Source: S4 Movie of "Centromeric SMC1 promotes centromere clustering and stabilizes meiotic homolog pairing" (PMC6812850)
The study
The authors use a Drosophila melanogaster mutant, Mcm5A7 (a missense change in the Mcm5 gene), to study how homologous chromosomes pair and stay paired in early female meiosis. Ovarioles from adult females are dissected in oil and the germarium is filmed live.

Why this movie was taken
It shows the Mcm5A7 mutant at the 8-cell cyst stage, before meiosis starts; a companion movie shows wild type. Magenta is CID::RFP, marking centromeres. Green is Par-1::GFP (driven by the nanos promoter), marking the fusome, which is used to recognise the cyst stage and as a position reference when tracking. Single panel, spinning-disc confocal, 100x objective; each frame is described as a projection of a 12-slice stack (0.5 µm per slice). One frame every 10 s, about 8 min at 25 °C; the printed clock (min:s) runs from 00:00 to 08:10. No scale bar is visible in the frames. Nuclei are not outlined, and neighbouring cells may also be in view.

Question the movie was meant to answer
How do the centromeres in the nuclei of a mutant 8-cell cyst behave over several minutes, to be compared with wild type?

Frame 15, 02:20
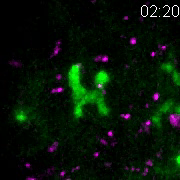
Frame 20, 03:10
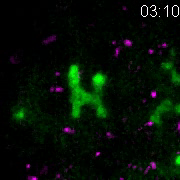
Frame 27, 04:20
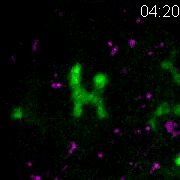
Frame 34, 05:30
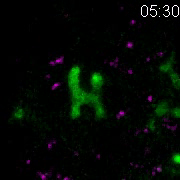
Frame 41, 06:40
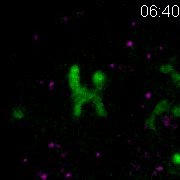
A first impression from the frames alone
Nuclei at the two ends of the long arm turn as mirror images, so the faces nearest the arm's tips move in matching directions. Seen: the group beyond the lobe-side end circles in one sense (clearest 04:40-06:10), and the group beyond the far end circles in the opposite sense (clearest 02:40-05:20). The notes record opposite senses but not the geometry. Each circle sits off its own tip, on the same side of the arm. On the part of each circle nearest its tip, centromeres run toward the arm's line and outward past the tip. Known: wild-type microtubules at this stage grow mainly from the fusome, and dynein turns the nuclei. Inference: the fusome may set the direction of rotation, as a polarised track on one face of each nucleus would. With only two nuclei, chance gives the mirror arrangement about half the time.

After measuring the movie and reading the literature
Opposite-turning nuclei near a fusome arm also reverse
Two germ-cell nuclei near the ends of one fusome arm turn in opposite directions for a few minutes, but both had just been moving the other way beside a nearly unchanged fusome, so the mirror arrangement (one pair, in one movie) is most simply chance in a motion already known to occur.

Centromeres in the female fly germline are tethered to the nuclear envelope, and before meiosis the nuclei are known to rotate through microtubules and envelope linkers (review PMC9140367). The first reader saw two nuclei near opposite ends of a fusome arm turning as mirror images and asked whether the fusome sets the sense.

The tests that claim needs cannot be run here: many nuclei, a nuclear envelope marker, depth and microtubule polarity. What exists is one pair of nuclei in one movie.

In the quoted window the opposite turns are real. The upper group goes counter-clockwise by about 490 degrees over frames 29-50, the lower clockwise by about 420 degrees over frames 8-34, with or without correction for fusome motion. The long axis of each group turns with its path. Inside frames 16-38, 13 of 19 short windows are in the mirror sense, none is same-sense and 6 are too slow to call. Near the tips both groups run outward.

The arrangement is not fixed. Just before, both nuclei (2 of 2) were retracing their paths: the lower group ran down its left side and then climbed back, and the upper group ran down its right side and then turned up. The fusome kept its orientation, moving at most 3.9 pixels locally. Over the whole movie 20 of 46 windows are mirror, 7 same, 3 flipped and 16 weak. Against this reading, the early upper motion is partly out of plane, so it is rocking and not a clean clockwise spin, and there is only one reversal per nucleus.

Two other circled nuclei turn in different senses, and one wild-type nucleus turns back. These are few and weak.

The geometry is looser than claimed. A third, slow nucleus lies about as close to the tips as the two turners. Fig 3a, this field rotated, circles the upper nucleus but not the lower group, which may belong to another cyst; only five of eight nuclei are circled. S6 and S5 are excerpts of S4 and S3, so there is no independent repeat.

The paper plots the upper nucleus's path and scores covered volume; its model (Fig 7) draws curved two-headed arrows without a fusome. I found no mention of sense in the passages read. Mouse work already plots cumulative turning, with long one-way runs and wiggling (PMC6096571).

My reading, inferred, is independent turning with minutes-long persistence, the mirror arrangement being chance (about 75%). A fusome-set or fusome-biased sense is unlikely (about 6%) but not excluded by one pair.

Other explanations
1. Fusome sets or biases rotation sense through a polarised track. About 6%. For: in the window both near-tip faces run outward past the tips. Against: path reversals beside a nearly unchanged fusome in 2 of 2 nuclei; 1 pair only; lower group not circled in Fig 3a; no microtubule label. Fusome-grown tracks that supply force but not its sign remain compatible with the best explanation.

2. Fusome or local microtubule layout changed around frames 8-16 and reset the sense. About 7%. For: small local fusome shift, up to 3.9 px. Against: no visible change of arm orientation; microtubules unseen.

3. Mechanical counter-rotation of neighbours. About 3%. Against: a nearly still nucleus lies between them; turning points differ (lower about frames 8-12, upper about frame 16).

4. Tracking, projection or drift artefact in the window. About 5%. Against: centroid and long axis agree, and fusome correction changes nothing. Projection does limit the early upper phase.

5. Mcm5A7 effect. About 4%. Against: one wild-type nucleus also turns back; paper finds no difference in covered volume (p = 0.75).

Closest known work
Nearest opened: PMC6812850 (source; passages and figures read). Same nucleus and same movement, scored as covered volume; rotation sense is not scored.
- PMC6096571 (passages read): plots cumulative clockwise/counter-clockwise rotation; mouse oocytes hold one direction for long periods, spermatocytes wiggle. Same kind of behaviour; other species, no fusome comparison.
- PMC9140367 (review, passages read): Klaroid/Klarsicht tether Drosophila centromeres, interact with microtubules and induce nuclear rotations. Nothing on sense in the passages read.
- PMC4263375 (passages read): mouse spermatocyte rotation is unidirectional and microtubule dependent. Differs in species and stage.
- PMC7612008 (passages read): fusome recruits Patronin and organises microtubules from region 2a; no nuclear rotation; later stage.
- Christophorou et al. 2015 (cited in PMC9140367; not found in search, not opened): probable true precedent; whether it treats sense is unchecked.

Left as new: only a description, in one pair of nuclei, of opposite senses and of reversals.

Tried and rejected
- S5 and S6 as independent replicates: rejected, excerpts of S3 and S4.
- Template matching of S5/S6 gave no output; replaced by track correlation.
- Drift: whole-frame shift at most 2.6 px, fusome-only shift up to 3.9 px; correcting for it leaves runs and reversals in place. My earlier wording 'unchanged fusome' was too strong and is narrowed to 'nearly unchanged'.
- Window counts at 10, 20 and 30 degrees: mirror 23, 20 and 19 of 46; same 12, 7 and 3; flipped 4, 3 and 0. The flipped early phase therefore depends on threshold and is not claimed as a stable state.
- Top-middle nucleus and late frames of the right-hand nuclei: too tangled or faint to score.
- Lower-right nucleus as a test of the outward-at-tip rule: uninformative geometry (inference).
- Searches for fusome-set rotation sense found nothing on point.

